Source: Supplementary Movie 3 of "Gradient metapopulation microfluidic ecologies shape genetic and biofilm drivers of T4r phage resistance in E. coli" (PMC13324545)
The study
The authors put motile E. coli into a microfabricated array of small hexagonal chambers joined by narrow corridors, set up a gradient of the lytic bacteriophage T4r across it, and follow the population by fluorescence time-lapse microscopy. Clones are collected afterwards, sequenced and tested.

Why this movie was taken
A mutant clone recovered from an earlier run with phage (most likely the one called mutant 1) was put back into the same kind of device with a T4r gradient. The bacteria carry a plasmid for constitutive eGFP, so green shows where cells are; the phage is not labelled. About 10,000 cells are loaded into the inlet hole at the centre. LB medium flows in side channels joined to the outer chambers by shallow nanoslits that pass nutrients and phage but not cells. Phage enters from the bottom channel (label T4r), so its concentration is set up to be highest at the bottom. Single view of the array, 30 °C, one image every 15 min, 0 to 19.75 h. Scale bar 1 mm.

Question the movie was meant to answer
How do the mutant bacteria spread, distribute and grow over time in different parts of the phage gradient?

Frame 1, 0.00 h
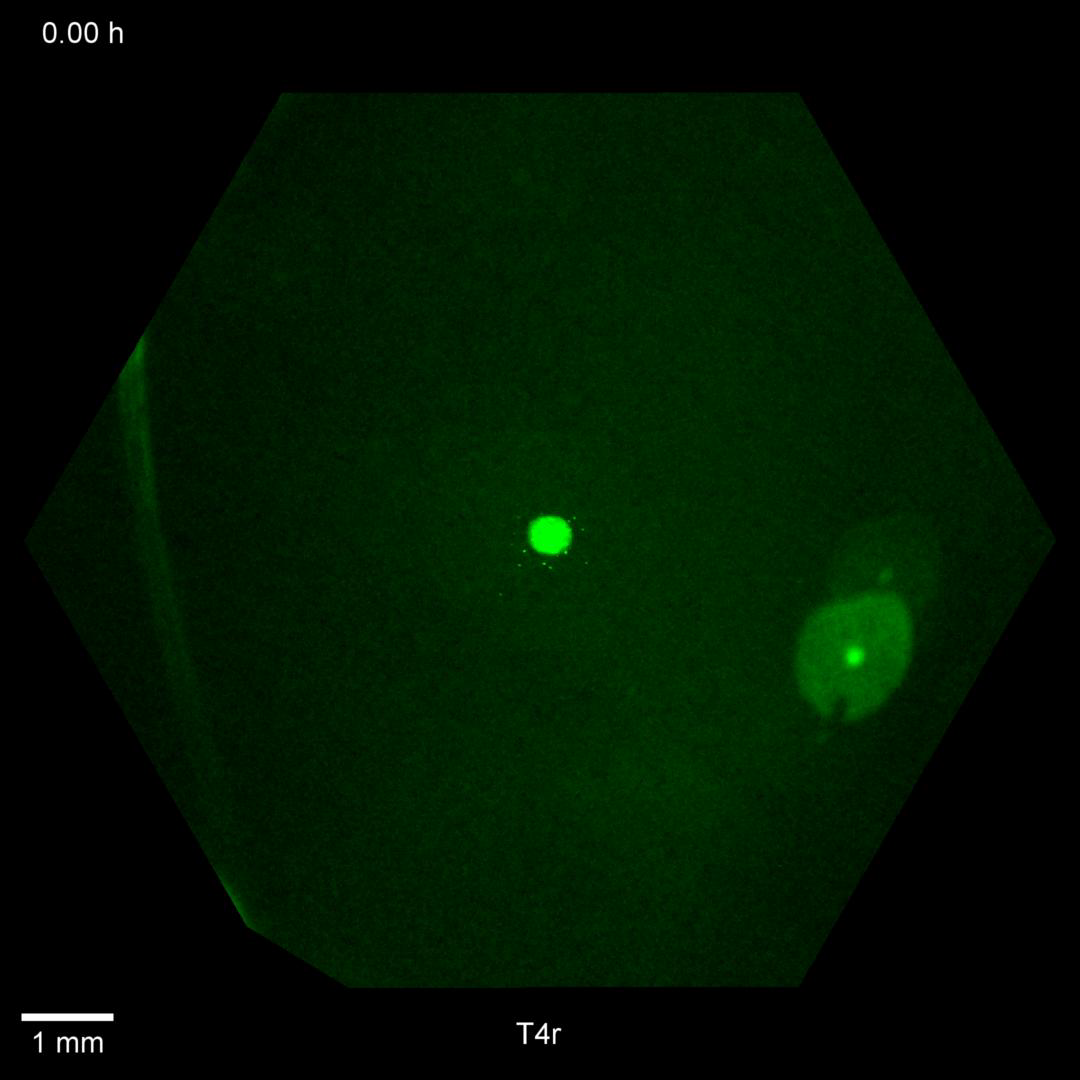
Motile *E. coli* cells are still concentrated in the central inlet, poised to colonise a landscape of small habitats linked by corridors. Each cell swims by rotating its flagella, alternating runs and tumbles. As the cells consume nutrients they can create local attractant gradients and follow them outward by chemotaxis, while division fills the chambers behind them. LB enters from the edges, so the outer chambers should be best fed.

The T4r gradient is probably already in place. In the profile the authors calculated for a companion run, log10 phage concentration at time zero is about 8 to 9 along the source edge and its two flanking edges, 2 to 3 at the centre and about 1 at the far edge. In other work, T4 attaches to *E. coli* through LPS and OmpC [PMC5221442], replicates and lyses the cell; r mutants lack normal lysis inhibition and so burst hosts promptly. This clone was recovered after phage exposure, so it may carry a change that blocks infection, perhaps in the receptor. The test is whether it can spread and grow toward the phage source as well as away from it, and at what cost.

Constitutive eGFP marks a dense inoculum in the inlet, with only a few faint specks just outside it, probably cells or small groups that left or were washed out during loading. The rest of the array shows no population above background. The oval patches and side streak do not follow the chamber pattern and are probably not colonies. Neither phage effect nor killing can be judged yet.

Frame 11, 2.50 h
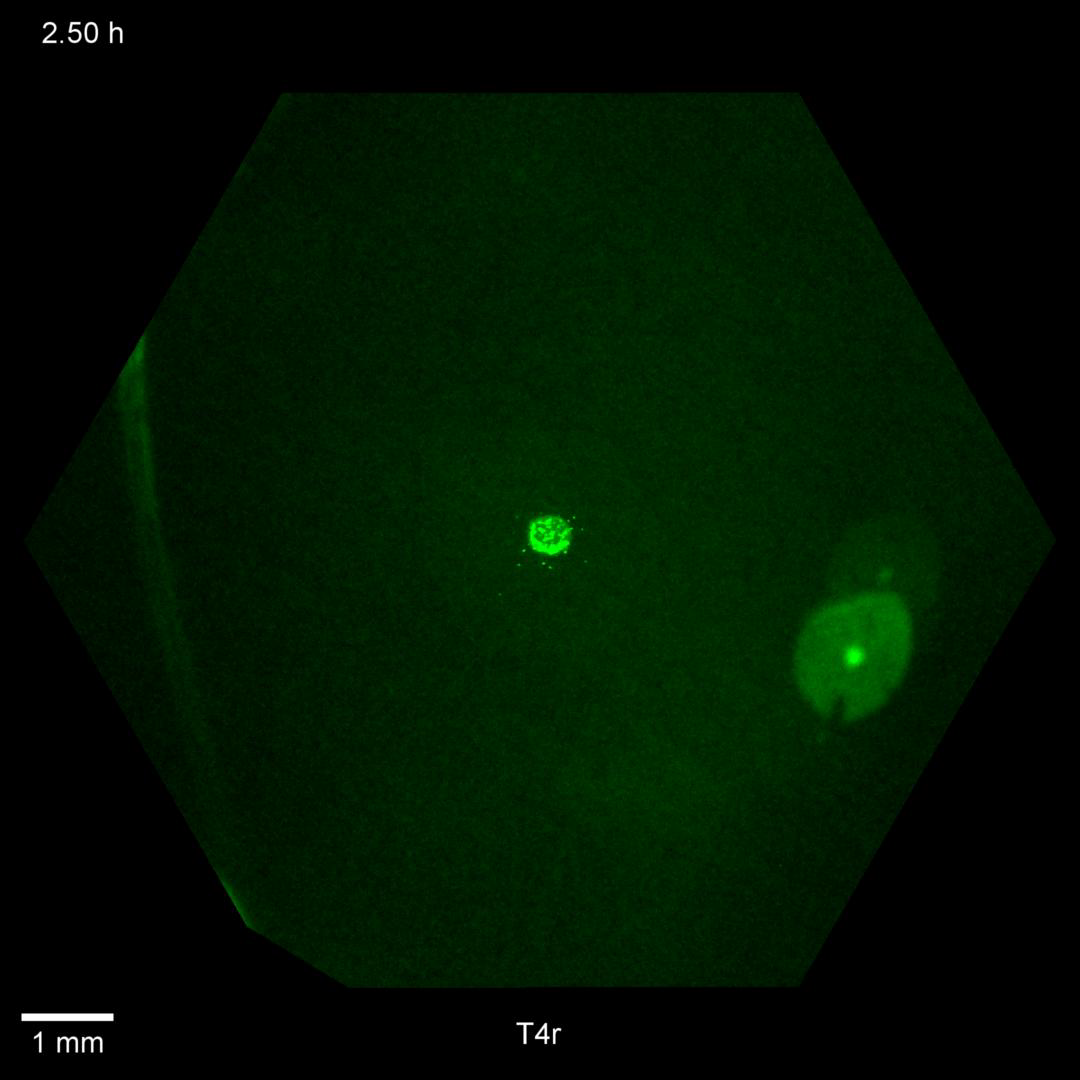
The mutant population is thinning out of the inlet while no colony yet shows elsewhere. The solid eGFP disc dims through the first hour, fastest between 0.5 and 1 h, and breaks into bright clumps with dark gaps; by about 2 h the loss has stopped. The likeliest reading is that free swimmers leave through the corridors, while cells stuck to the surface or to each other stay behind as the lasting clumps. Dispersed over so many chambers, about 10,000 cells could easily fall below detection, and lag or the first few divisions would not yet make up for that dilution. Settling or clumping could contribute; steady bleaching would not stop at 2 h.

Lysis is a poor explanation for the early loss. In the calculated profile of the companion run, phage at the centre is about a million-fold scarcer than at the source edge, so few inlet cells would meet one. No bias toward or away from phage is visible.

Most specks around the inlet keep their positions and are probably stuck cells; one fades within about 1.5 h, as if its cells had detached or swum off.

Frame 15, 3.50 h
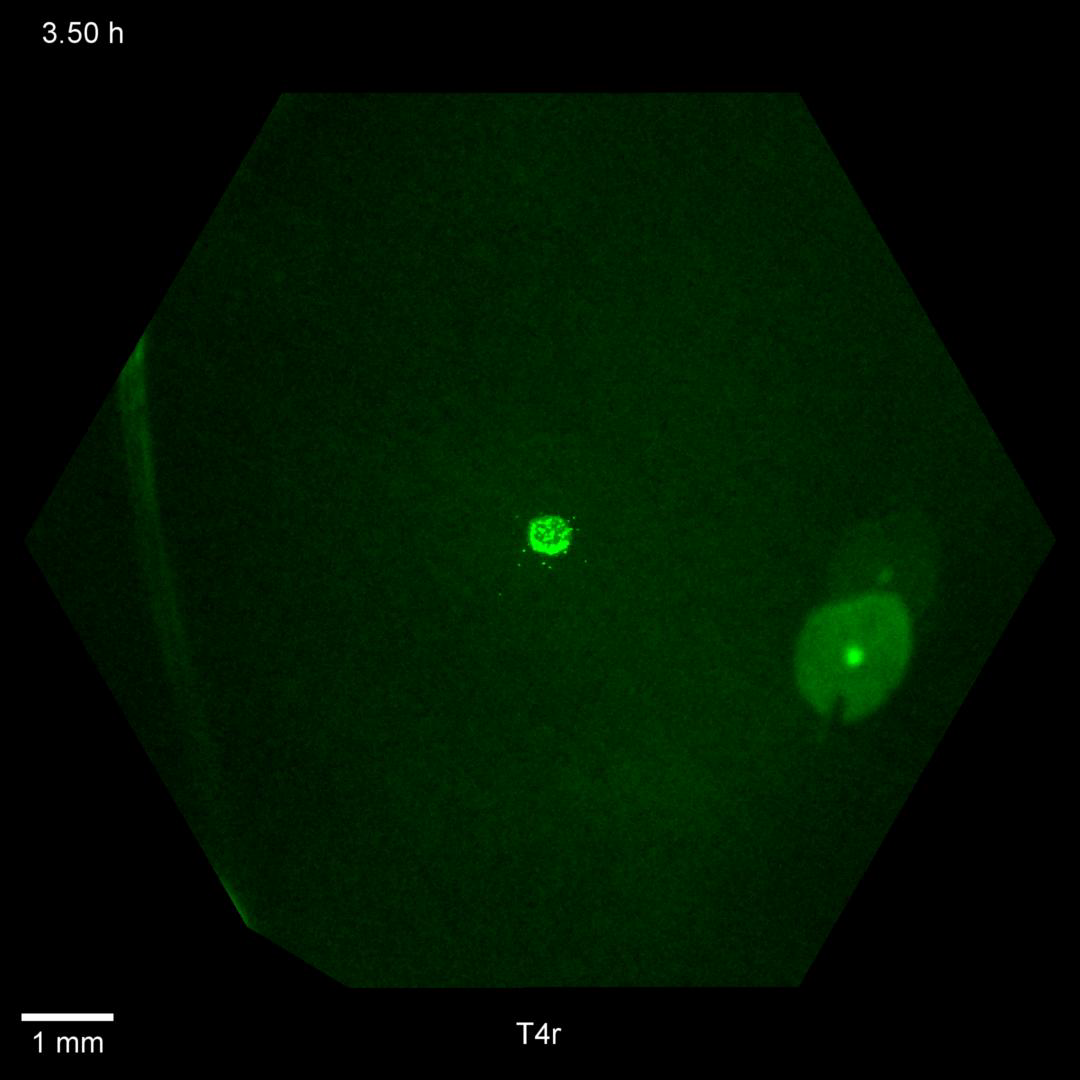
The mutant cells left in the inlet have stopped thinning and begin a very slow build-up, while those that left have still not built a visible colony. The clumps keep their pattern, but eGFP in and between them creeps up by a few per cent over the hour. The rise is small but steady from image to image, which makes bleaching a weaker explanation for the earlier thinning and fits retained cells coming out of lag, with part of their progeny perhaps swimming away.

Dispersed cells are probably dividing below detection. In LB at 30 °C, *E. coli* typically doubles about every 30 to 45 min after lag, so a few generations spread over the whole array could still be too sparse for eGFP to rise above background. Slow growth of the mutant or few successful emigrants would look the same.

One of the brighter specks beside the inlet loses half its signal by 3.5 h, probably cells coming loose. The persistence of the inlet cells says little about resistance, because the calculated phage concentration at the centre is low. No difference between the phage side and the far side has appeared.

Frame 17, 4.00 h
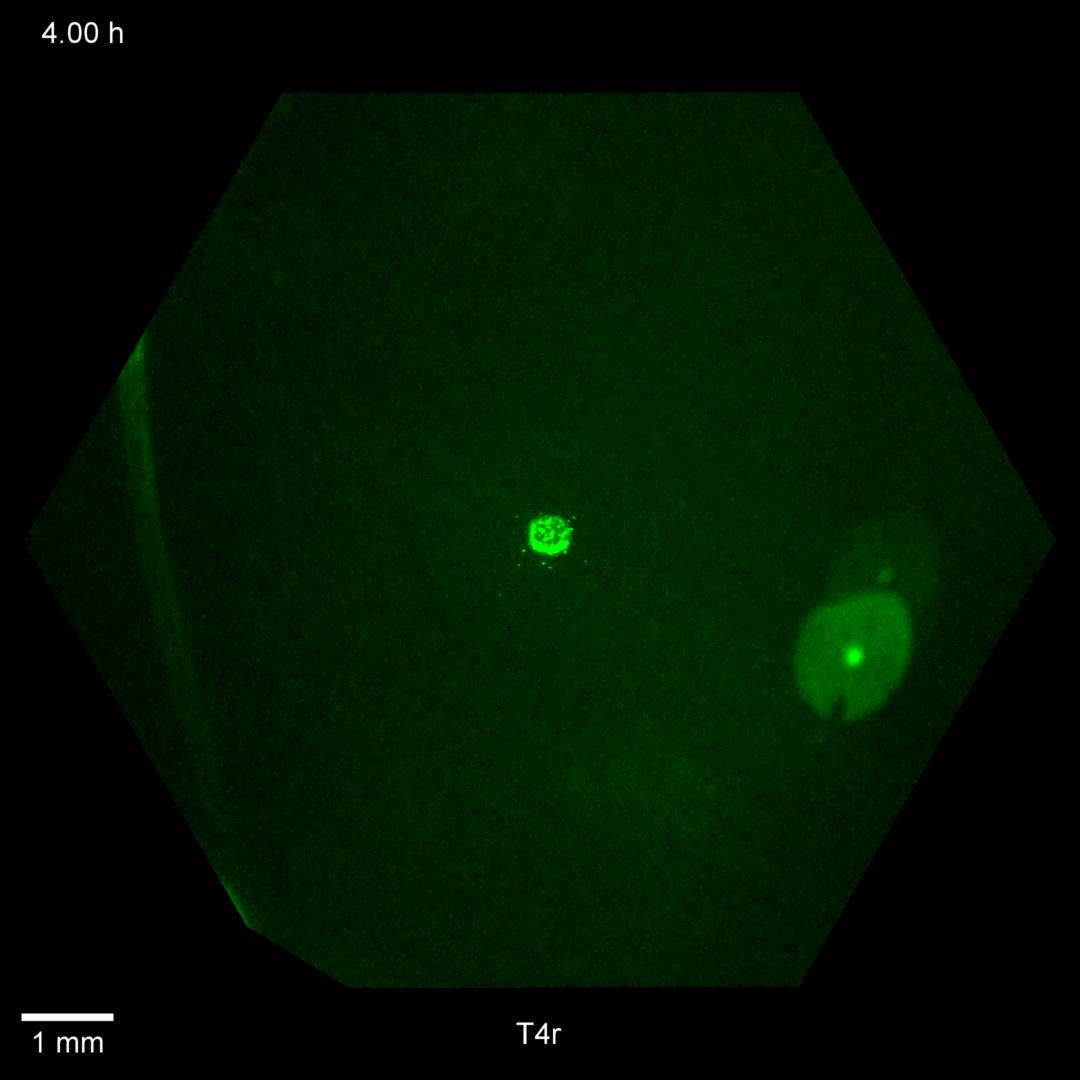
The mutant population is still in its hidden phase: no colony rises above background by 4 h, on either the phage side or the far side. The inlet clumps look fuller at 3.75 h, but the whole field brightens by about a tenth in that one image and returns to baseline by 4.00 h, so this is an exposure or lamp fluctuation, not growth. One bright speck beside the inlet, already fading, disappears at 3.75 h while the others stay, which suggests its cells detached and swam or drifted off.

Net brightening in the inlet is only about 1 to 2 per cent over the half hour. Cells doubling at the usual LB rate would have nearly doubled, so either the retained cells divide slowly, perhaps because they are still leaving lag or the crowded centre is poorly fed, or their daughters swim away as they form. The clumps are also close to saturation on this display, so growth inside them registers poorly. Faint, diffuse unevenness across the array does not follow the chambers and cannot be read as cells. Neither resistance nor killing can be judged yet.

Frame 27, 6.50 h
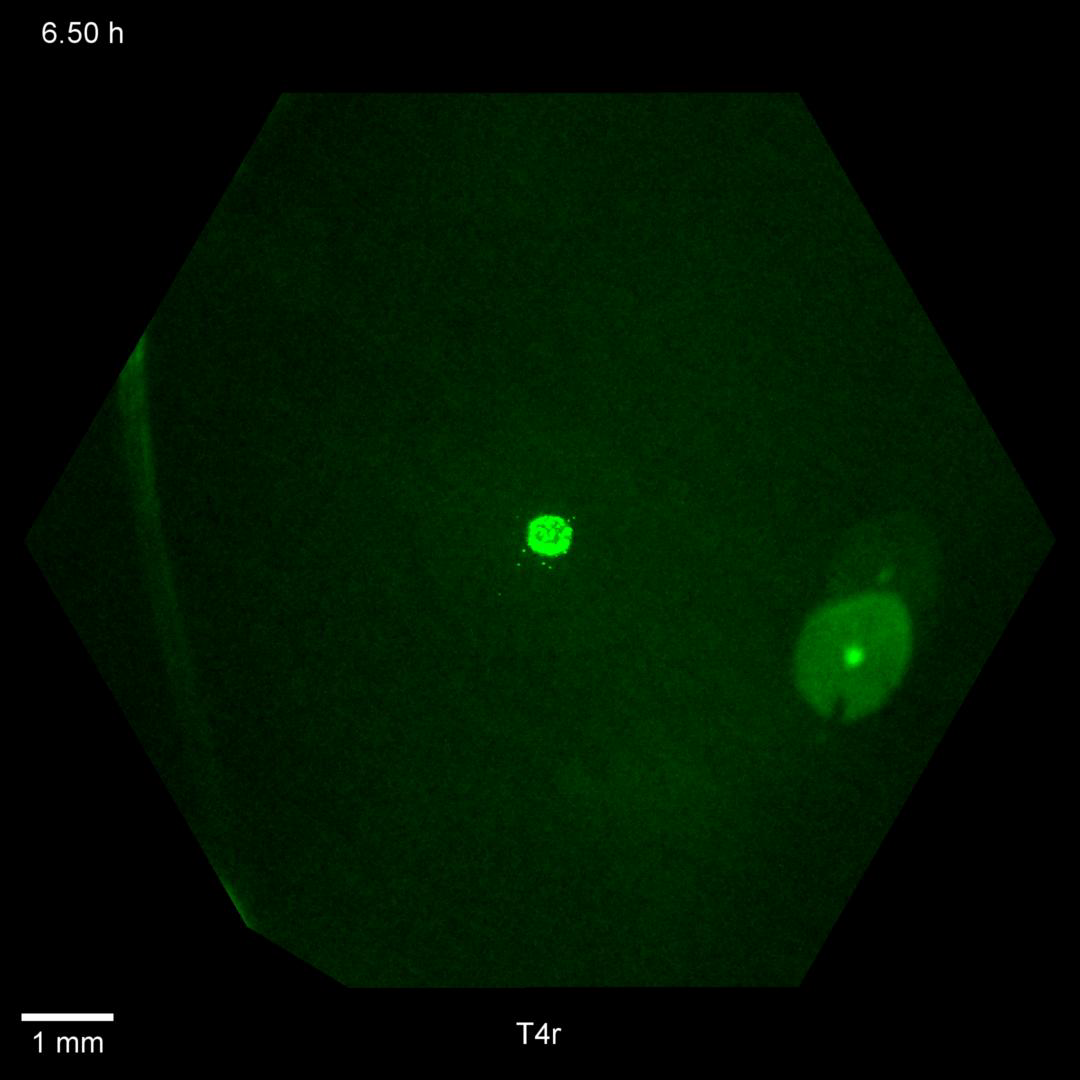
The mutant population is now clearly building up in the inlet. The slow rise of the past hour speeds up after about 4.5 h; the gaps between the eGFP clumps close, and by 6.50 h the cells form an almost continuous disc with a fuller rim. Division has begun to outpace departure, so the near-flat signal up to 4 h looks more like late lag or export of daughters than lasting poor growth. Rising eGFP per cell or swimmers returning could contribute. A focus or lamp change is unlikely because background stays constant and most specks around the inlet barely change.

One speck vanishes between 5.5 and 6.0 h without leaving a trace, again as if its cells had come off the surface.

Three to five LB doublings would fit into this interval, but the saturated display prevents a rate estimate. No colony has emerged elsewhere, on either the phage side or the far side, so the emigrants remain undetected. The calculated phage concentration at the centre is still several orders of magnitude below that at the source edge, so growth here does not yet demonstrate resistance.

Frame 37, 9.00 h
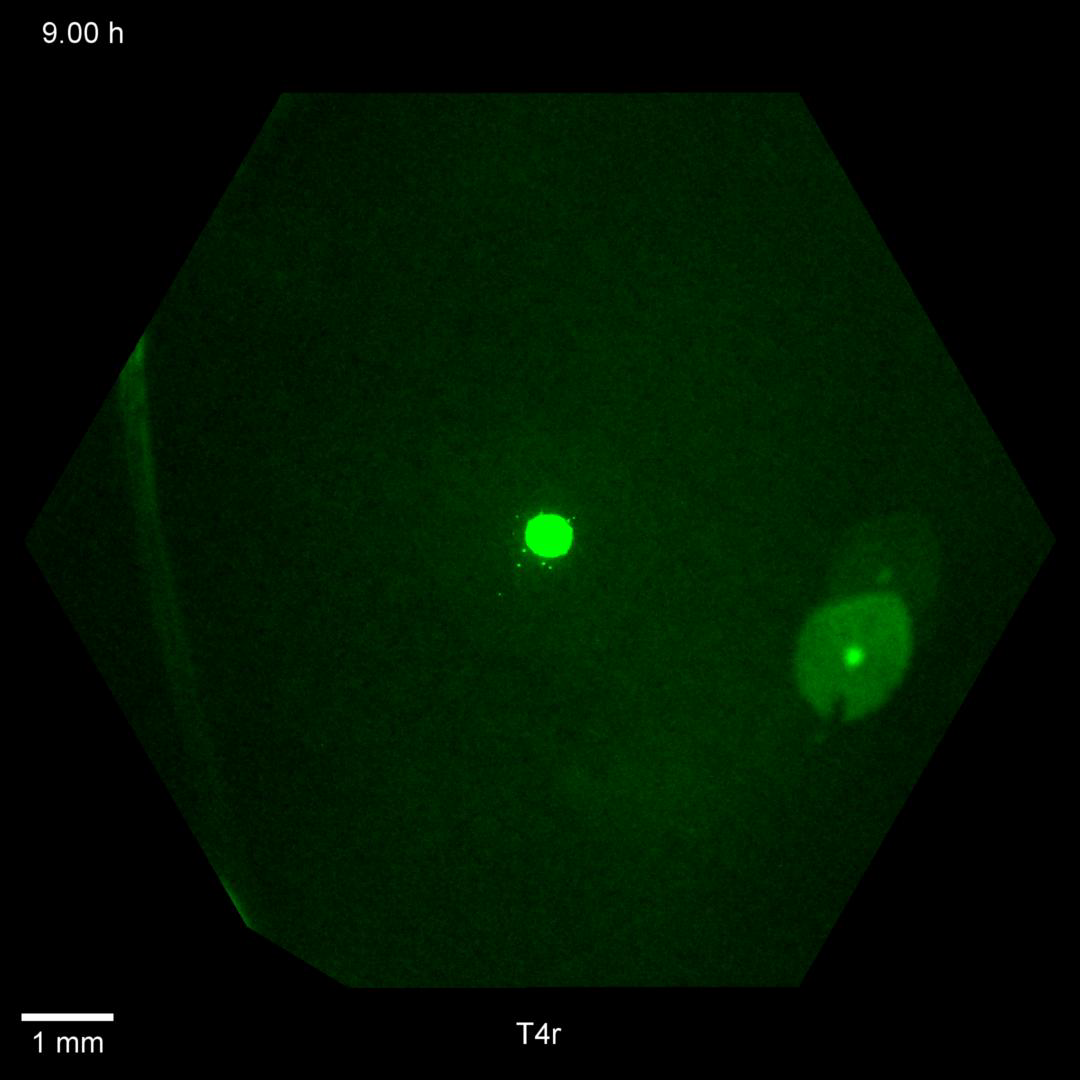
The mutant cells have filled the inlet. The remaining gaps among the eGFP clumps shrink through 7.75 h and are gone by about 8.25 h, after which the disc widens only slightly, to about 0.5 mm. This supports division outpacing departure, with the inlet wall probably limiting expansion. Saturation hides any further growth and cannot show whether these cells are entering stationary phase.

No colony is visible elsewhere, even in the outer chambers that should be best fed. Several hours of LB-rate growth should have multiplied the emigrants many-fold, so their absence from view now suggests that few left, that they grow slowly, or that shallow chambers give too little signal; the inlet is probably deeper. A faint glow hugging the disc could be scattered light or cells just outside it.

Several surrounding specks hold position and start to brighten, one of them far enough from the disc that scattered light cannot explain it. They are therefore living, attached cells beginning to form microcolonies, not debris. In the calculated profile of the companion run, log10 phage concentration at the centre is still only about 3 to 4, so resistance remains barely tested here.

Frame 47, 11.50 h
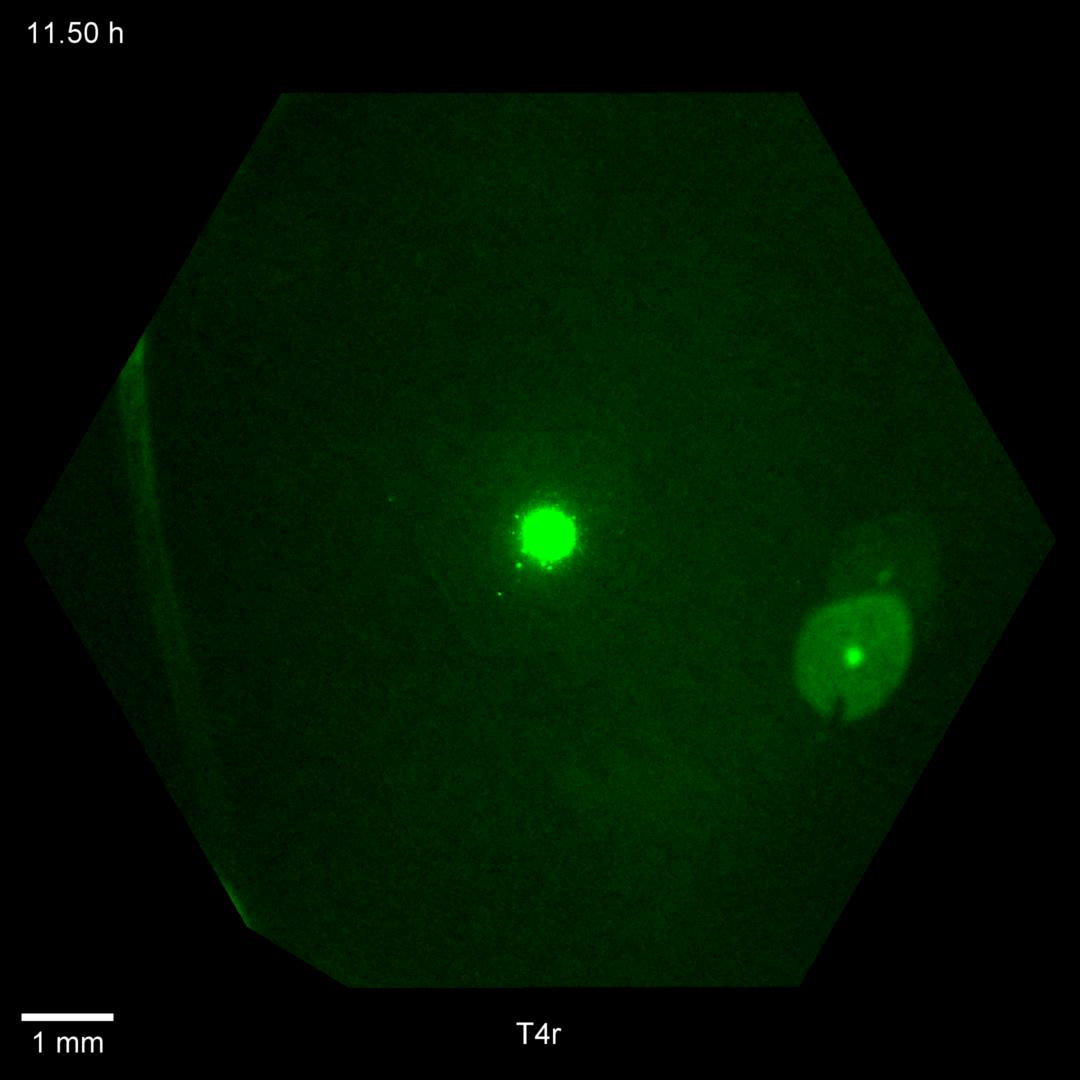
The mutant population in the inlet is probably still growing, so the full disc at 9 h was not its limit. The saturated eGFP disc widens in diameter by roughly a fifth (about half in area), mostly after about 10 h, and its sharp rim becomes fuzzy as a halo builds around it and swallows the closest specks. A brighter population behind the saturated display would spread this way through scattered light alone. Cells may also be packing the shallow space around the inlet, but no separate chambers can yet be made out to show it. Continued eGFP accumulation in slow-growing cells could add to the signal.

Attached cells are growing too: a speck about 0.9 mm from the inlet roughly doubles in brightness, as expected of a microcolony.

The halo is slightly fuller away from the phage side, too little to read as avoidance, since a small optical offset would give the same. A faint new speck has appeared about 1.8 mm from the inlet since about 10.5 h, perhaps a small cluster, but it needs to persist and grow to count as a colony. The outer chambers remain below detection. With phage calculated to be sparse at the centre, this growth is not evidence of resistance.

